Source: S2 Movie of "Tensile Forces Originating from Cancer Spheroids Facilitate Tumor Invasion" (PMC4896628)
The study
The authors embed spheroids of mouse colon carcinoma cells (CT26 line) in a collagen I gel, a model of a tumour in its extracellular matrix, and study the mechanical interaction between the cells and the matrix and its relation to invasion.

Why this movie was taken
It is part of the basic description of the model, with cells and collagen followed together in an uncut gel. CT26 cells stably express cytoplasmic GFP. The rat tail collagen (2 mg/ml) was polymerised around the spheroid at room temperature, is attached only to the dish bottom, and is partly labelled with the red dye TAMRA. Four panels show the same field, left to right: bright field, GFP cells (green), collagen (red), and green and red merged. Spinning disk microscopy, one image per hour for 24 hours; a clock in hours is printed top left. The caption gives a z projection of 100 µm. Spheroids in the study start at about 300–350 µm in diameter; no scale bar is visible in the frames seen.

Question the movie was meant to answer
How do the spheroid, its cells and the surrounding collagen each change, if at all, over the first 24 hours, where and when?

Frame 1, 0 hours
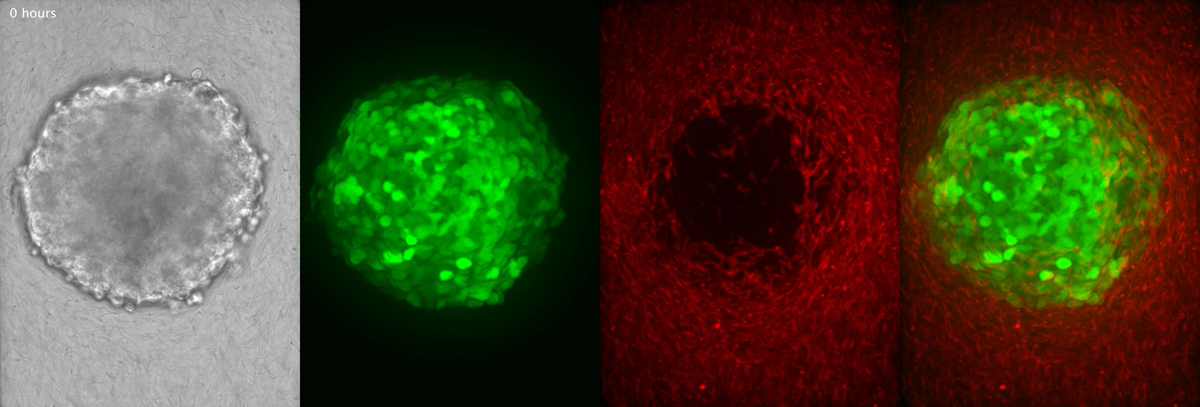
The system is a small model tumour: several hundred micrometres of packed CT26 carcinoma cells enclosed in a collagen I network. Cell-cell adhesion and cortical actomyosin tension generally hold such aggregates compact. In other carcinoma gels, surface cells grip collagen through integrins, pull fibres inward with actomyosin, and may cut them with proteases, while proliferation pushes outward. Because this gel is anchored only at the dish bottom, it can yield to either kind of force. The experiment asks which changes come first, in the cells or the matrix, and where.

At 0 hours the spheroid is compact and nearly round. Its cells are tightly apposed, and cytoplasmic GFP varies from cell to cell, probably through differing expression, rounding or depth. Rounded cells make the rim bumpy, and some peripheral cells look flattened along the surface, but no cell or strand has clearly entered the gel.

The collagen forms a fine meshwork with no obvious radial tracts. Fibres beside the spheroid tend to curve around it, perhaps because the gel polymerised against its surface. The core lacks labelled collagen; fibres overlapping the rim probably lie above or below it in the projection, so overlap is not evidence of invasion.

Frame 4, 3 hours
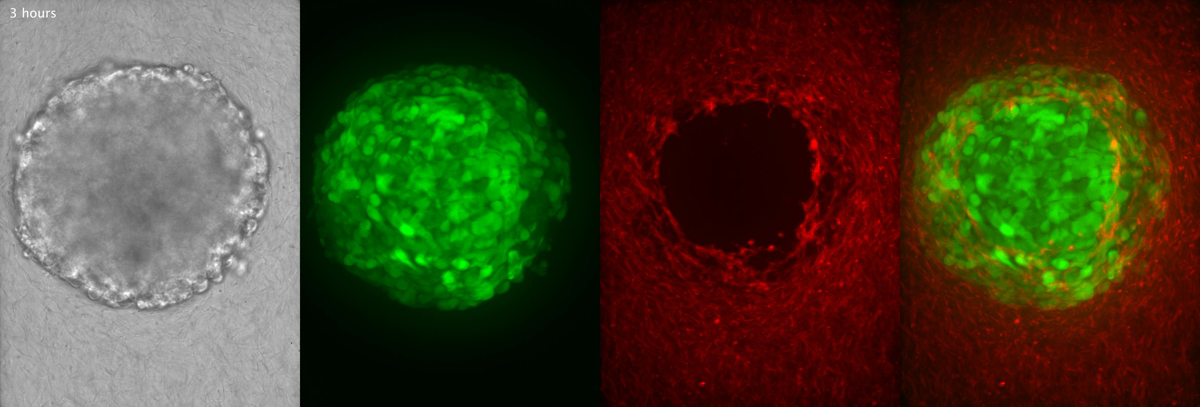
The surface cells appear to be remodelling the nearest collagen before any of them invade. Most of the loose fibres that overlay the spheroid's centre disappear within the first hour. Over the next two hours, collagen gathers into a brighter, sharper, mostly circumferential border around the slightly wider collagen-free area. Cells probably grip fibres through integrins and reel them in with actomyosin. Proteolysis could also clear fibres, but would not by itself explain the brighter border; a small focus shift could contribute to the central loss. The border still lies inside the cell outline, so it probably wraps the spheroid above or below its widest level.

The pull already reaches the distant gel. Fibres well beyond the cells have shifted toward the spheroid from every side, though by only about 0.7% of its starting diameter; convergence from all sides argues for traction rather than sample drift, and against the spheroid simply pushing the gel away.

The cells are active too: several rounded ones become angular or elongated, and neighbours rearrange, consistent with spreading and crawling along the surface. The spheroid stays compact, with no invading strand. Its outline widens by about 4%, perhaps as surface cells spread.

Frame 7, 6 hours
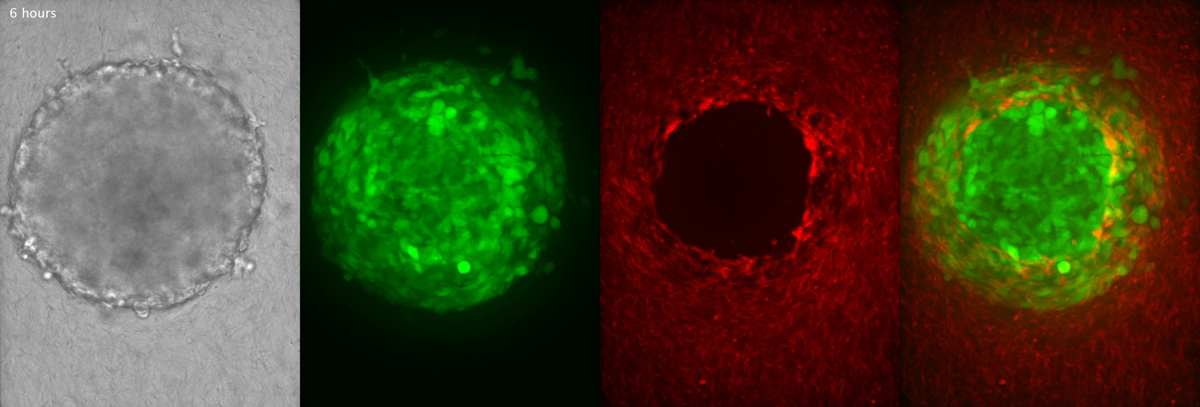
The first cells leave the spheroid while the surrounding gel is being drawn toward it. Small projections appear on the rim by 4 hours. At 5 hours a tapered, GFP-filled cell with a process already lies clear of the rim, and by 6 hours about seven cells lie outside it, mostly on that side, where a surface cell also extends a thin process. These are probably early invaders using actin-driven protrusions, although some rounded ones may simply be loosely attached.

The distant collagen keeps converging: its total inward shift rises from about 0.7% to 2% of the starting spheroid diameter, and to roughly 5% on the flank where the border forms its thickest patches. Surface cells probably pull through actomyosin, and the network transmits the pull outward. In glioblastoma spheroids, distant collagen also moves inward before cells migrate, through surface tension and fluid flow in the gel as well as cell adhesion (PMC11069407). The spheroid's width barely changes in these three hours, so the gel is not following a shrinking spheroid.

Most surface cells instead spread in place: the rim loses many refractile, rounded cells. One bright cell stays spherical from 4 to 6 hours, longer than a typical mitosis, so it may be arrested, dying or detached.

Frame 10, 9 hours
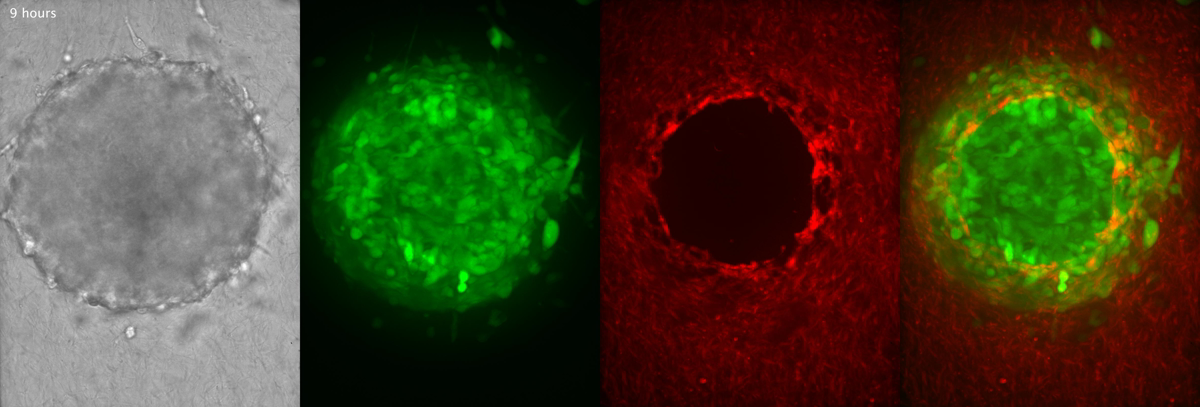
Single-cell invasion is accelerating: about 20 cells now lie outside the spheroid, against about seven at 6 hours, and by 8 hours one is nearly a third of the starting diameter beyond the rim. Thin GFP-filled processes extend outward by up to a fifth of that diameter. By 9 hours, a spindle-shaped cell and a larger oval cell lie along one flank. Elongation suggests integrin- and actomyosin-based crawling along fibres. Some detached cells remain rounded, and no multicellular strand has formed. The rim also looks more angular where processes leave, as expected if cells pull on anchored fibres.

The distant gel keeps moving inward, to about 3% of the starting diameter in total, so traction continues as cells escape. The collagen border becomes more continuous, with cell-sized dark gaps just outside it, mainly on the flank with the spindle-shaped cell. Cells probably occupy these gaps after pushing fibres aside, bundling them or digesting them; the movie cannot separate these. The collagen-free area widens only slightly, and the spheroid's diameter grows by about 2%.

The persistently round cell becomes two bright bodies of similar size at 8 hours, still round at 9. Similar sizes favour delayed division, but apoptotic fragmentation is possible.

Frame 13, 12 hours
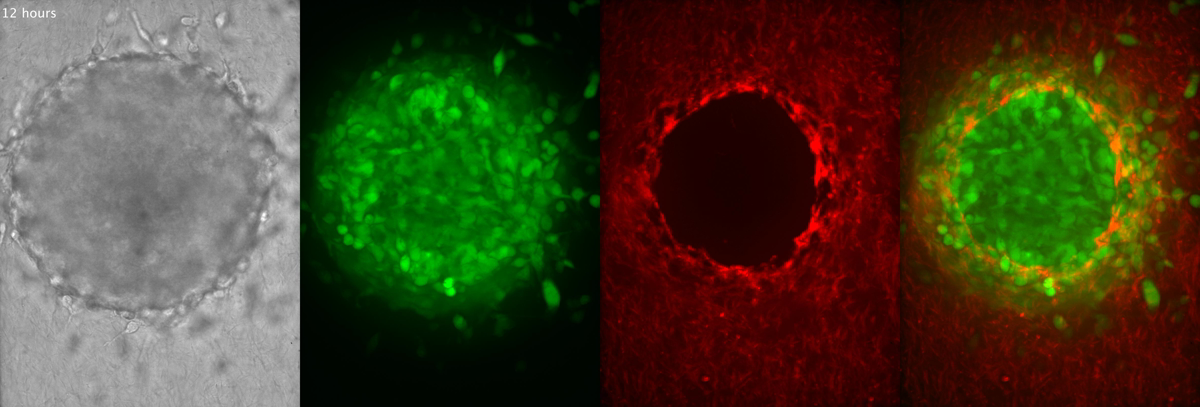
Invasion is now a steady escape of single cells from much of the spheroid's surface. About 37 GFP-filled cells lie beyond the rim, nearly twice the number at 9 hours, crowded most on the flank of the earlier spindle-shaped cell, and blurred shadows in the gel suggest others above or below focus. Branched cells with several thin processes appear by 10 hours, beside rounded ones, so invaders probably alternate between extending and rounding. The large oval cell travels about a fifth of the spheroid's diameter in three hours, mostly along the flank and then clear of it, showing active migration through the collagen.

The collagen border thickens into a mesh around more of the perimeter, with more cell-sized gaps, consistent with cells bundling fibres and making room as they cross. The distant gel continues inward, to about 4% of the starting diameter in total, and fibres about a third of a radius or more beyond the rim have lost their initial tendency to curve around the spheroid, as expected if tension pulls them toward it. The spheroid's size barely changes in this interval, so invasion has not visibly depleted its bulk.

The bright pair remains round after four hours. Daughters usually respread sooner, so slow division, arrest and death all remain possible.

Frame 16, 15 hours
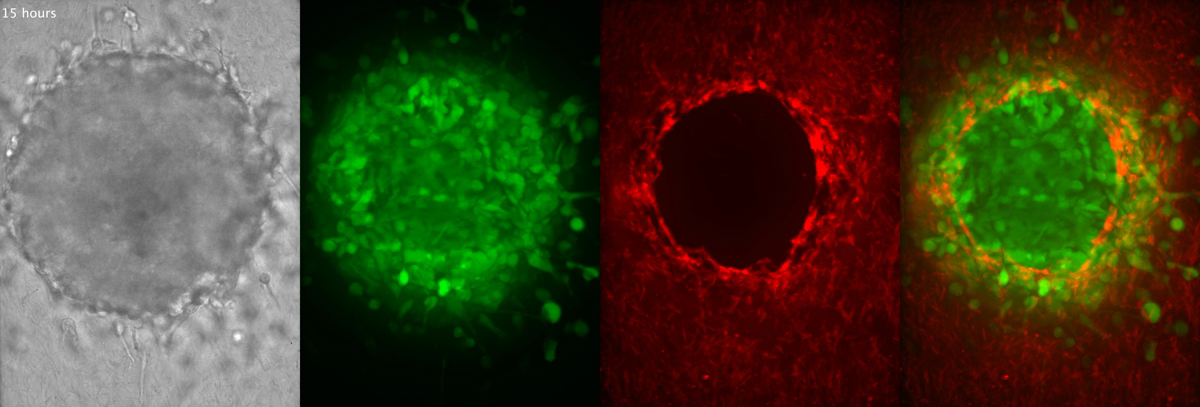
The invaders now extend longer processes into the gel, and the collagen near the spheroid shows its first outward-running bundles. Thin processes project from the side facing away from the first escapes by 14 hours, and from the flank with most invaders by 15. On that flank, an oblique collagen bundle appears at 13 hours, sharpens at 14, then blends into a wider mesh, while another bundle running straight outward nearby is clear at 14 and 15. On the side where cells first escaped, a thin outward strand also sharpens by 15 hours. Cells probably pull fibres taut and sometimes release or shift their grip, so some bundles last and others do not. On the flank opposite the most invaded one, rounded cells gather near a thickening border strand, suggesting sustained bundling.

The large oval cell, now shorter and rounder, nearly stops after 13 hours: its migration is intermittent, and it may be pausing or preparing to divide.

The distant gel has now moved inward by nearly 5% of the starting diameter, while the spheroid and collagen-free area barely change size in this interval. The spheroid is therefore gathering matrix without compacting. The bright pair turns irregular at 14 hours and is a two-lobed body at 15; late respreading is possible, weakening the case for death.

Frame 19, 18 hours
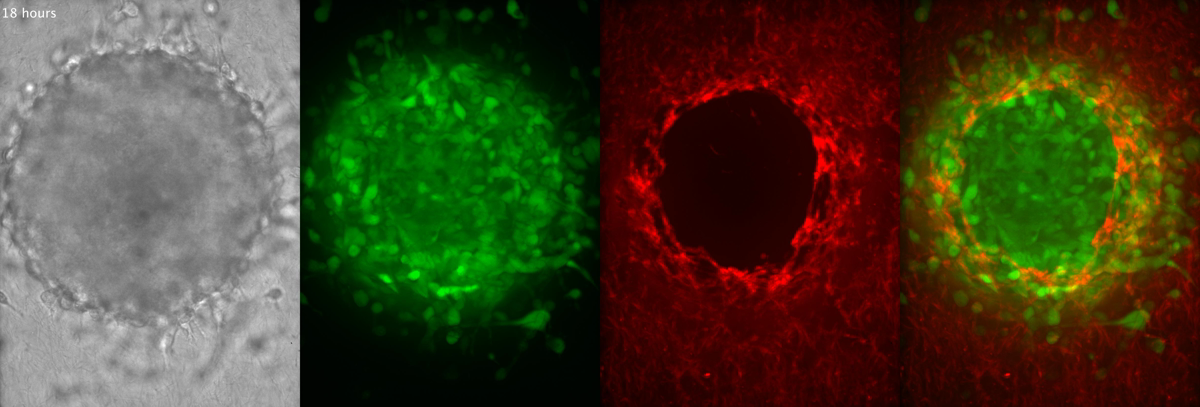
The invaders keep moving, and a few now appear to follow one another. At 18 hours, elongated cells lie end to end along the most invaded flank behind a tapered, outward-pointing cell, the first hint of a multicellular file. They may share a path opened in the collagen, though overlap in the projection could mimic this. About 50 cells now lie outside the spheroid, most of them single.

The large oval cell has not divided: its long process points back along the spheroid, unmistakable from 16 hours, then the cell re-elongates and shifts slightly that way. Its earlier rounding was thus a pause, and invasion is not strictly outward. A bright round cell becomes lobed at 16 hours and still looks paired at 17, suggesting division, though blebbing death is possible. The older bright pair becomes angular at 16 and appears to extend a thin process at 17, which favours late respreading after division.

The collagen border loosens into layered strands around elongated, cell-sized gaps, probably because crossing cells push fibres apart and bundle them, with or without proteolysis. On the side of the first escapes, the thin outward strand strengthens, a sign of sustained tension. The distant gel has moved inward by over 5% of the starting diameter, although the spheroid itself widens by only about 2% in this interval.

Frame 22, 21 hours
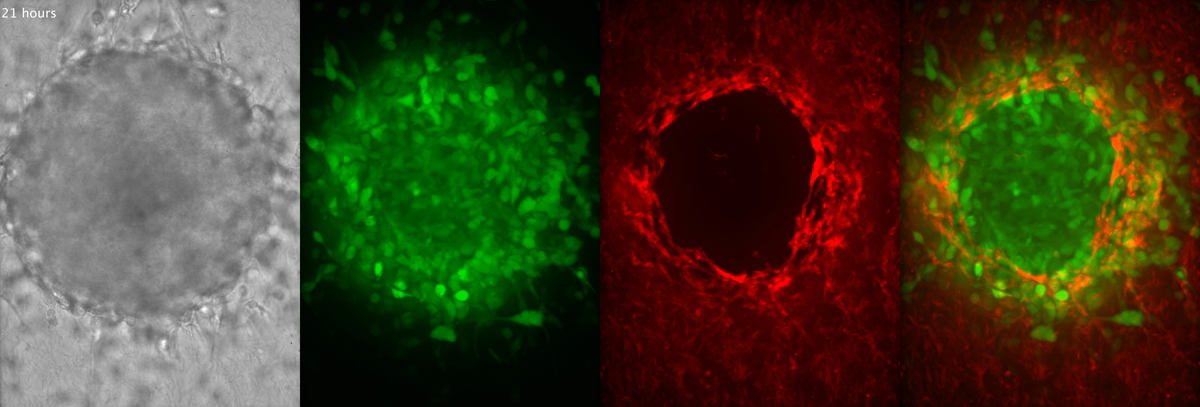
The invaders keep exchanging places with the spheroid's surface, and the multicellular file suggested at 18 hours does not advance as a unit. Its tapered leader is separated from the cells behind by 19 hours, then shortens in nearly the same place through 21, while the others stay against the rim; it was probably a brief alignment or overlap. Escape still looks mostly single-cell: on the side facing away from the first escapes, a lobed cell appears to bulge outward at 19 hours, then lies clear of the surface by 21. The large oval cell still holds its long process toward the spheroid; the process is prominent at 20 hours and thinner by 21, while the cell body moves little, so protrusion does not guarantee translocation.

The collagen reorganises into layered strands on the first-escape side, and the mesh thickens on the flank richest in invaders, probably through continued pulling and bundling. The outward strand on the first-escape side is strongest at 19 to 20 hours and still present at 21, consistent with traction held for hours. The distant gel has now moved inward by about 6% of the starting diameter while the spheroid stays nearly constant in size, so matrix contraction proceeds without bulk compaction.

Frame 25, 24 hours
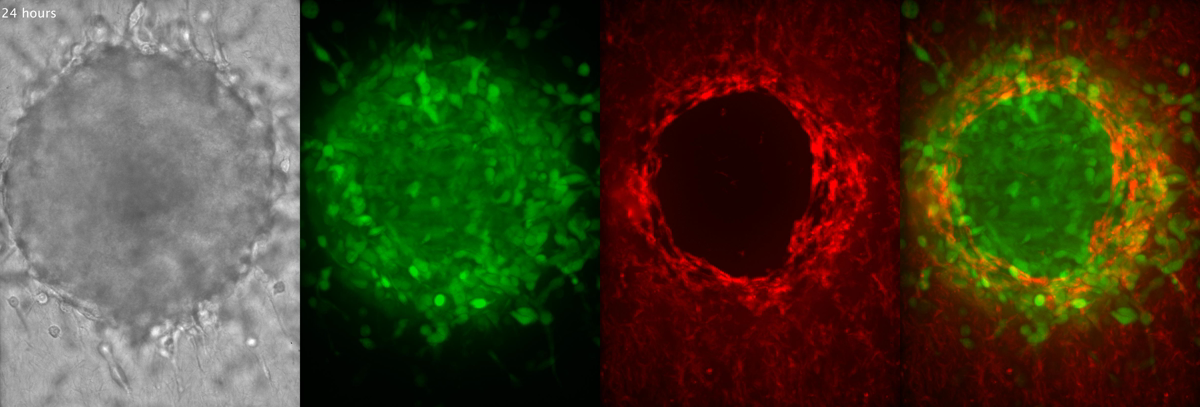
By 24 hours the spheroid is a coherent core, about 9% wider than at the start, surrounded by motile cells and remodelled collagen. More than 60 cells lie outside it. Invaders extend long, thin processes on the side facing away from the first escapes and between the cells on the most invaded flank. On the first-escape side, a spindle-shaped cell keeps a process trailing toward the spheroid. The large oval cell loses its long process and becomes compact without advancing, so at least some invaders probe or hold their grip rather than travel. Escape still looks mainly single-cell.

The collagen strands spread into a more even mesh around the perimeter, while a long gap on the invaded flank persists for all three hours with an elongated GFP-filled cell in or across it. Bundles therefore seem to outlast individual cell movements, perhaps through fibre entanglement or continued traction; proteolysis remains untested. The outward strand on the first-escape side weakens by 23 hours.

The distant gel has moved inward on every side, by about 7% of the starting diameter on average, and its fibres now lean slightly outward instead of curving around the spheroid. Inward gel motion and collagen condensation were both visible before cells escaped, but that order alone does not prove that remodelling enabled escape.

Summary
CT26 cells held together in a spheroid meet an anchored collagen network that they can probably grip through integrins, pull with actomyosin and perhaps digest. At 0 hours the spheroid is compact, and no cell has clearly entered the gel. By 3 hours the nearest collagen forms a brighter circumferential border, fibres over the centre have largely gone, and even the distant gel has begun to move inward. Surface cells spread, the first separate cells appear at 5 hours, and about 20 lie outside by 9. By 12 hours escape involves much of the surface, and from 12 to 24 hours cells extend processes, pause, reverse and mix with the surface. Files of cells are brief or doubtful. The collagen border thickens into layered strands around cell-sized gaps and, by 24 hours, a broad shell.

Throughout, the gel converges on the spheroid from every side. Distant fibres shift by about 2% of the starting spheroid diameter by 6 hours, 4% by 12 and 7% by 24. Meanwhile the spheroid outline widens by about 9% and the collagen-free area by nearly 20% in diameter, so matrix contraction and modest expansion go together. Proliferation, spreading or flattening could cause the expansion; focus drift may contribute.

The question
The movie answers most of it. The spheroid stays coherent and modestly enlarges, with nearly half of the widening in the first 3 hours. Its surface cells spread, and cells escape mainly singly: about 7 outside at 6 hours, 20 at 9, 37 at 12, 50 at 18 and over 60 at 24, crowded most on one flank. Collagen condenses around the spheroid by 3 to 6 hours and thickens through 24. The distant gel moves inward from the first hours, and its fibres, at first curved around the spheroid, come to lean slightly outward; some outward strands last for hours. Depth, forces, proteolysis and proliferation remain unresolved in this projection of one spheroid, so it cannot show whether contraction enables escape.

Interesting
1. The gel is drawn inward while the spheroid enlarges, and the inward motion starts before cells escape at 5 hours. Contractile surface cells probably pull, though surface tension and fluid flow can draw collagen inward around expanding glioblastoma spheroids too (PMC11069407). Many tumour lines turn distant collagen radially, which depends on Rho kinase and myosin II (PMC4773852). I am confident of motion and order, not of cause. Inhibit myosin II or integrin β1 from the start, track fibres, and count escaping cells.

2. Elongated gaps lie between collagen strands on the invaded flank; one grows from about 12 hours and remains at 24, with a GFP-filled cell apparently in it. Gaps may be reusable paths, or spaces simply occupied by cells. Confidence is moderate for persistence, low for reuse. Track nuclei in three dimensions alongside collagen, with an MMP inhibitor and a stain for cleaved collagen.

3. GFP over the core falls from about 1.7 times the outer shell's signal to 0.9 times. Average GFP signal per frame stays constant within 0.3%, so brightness was probably rescaled and only this redistribution can be read, not absolute dimming. Cells spreading outward, scattering by overlying cells, hypoxia (GFP maturation needs oxygen) or loss of core cells could explain it. In the study's cut-gel movie the core also dims relative to the rim. Confidence in the relative change is high, in a biological cause low. Image a spheroid only at 0 and 24 hours, then stain sections for hypoxia and cell death.

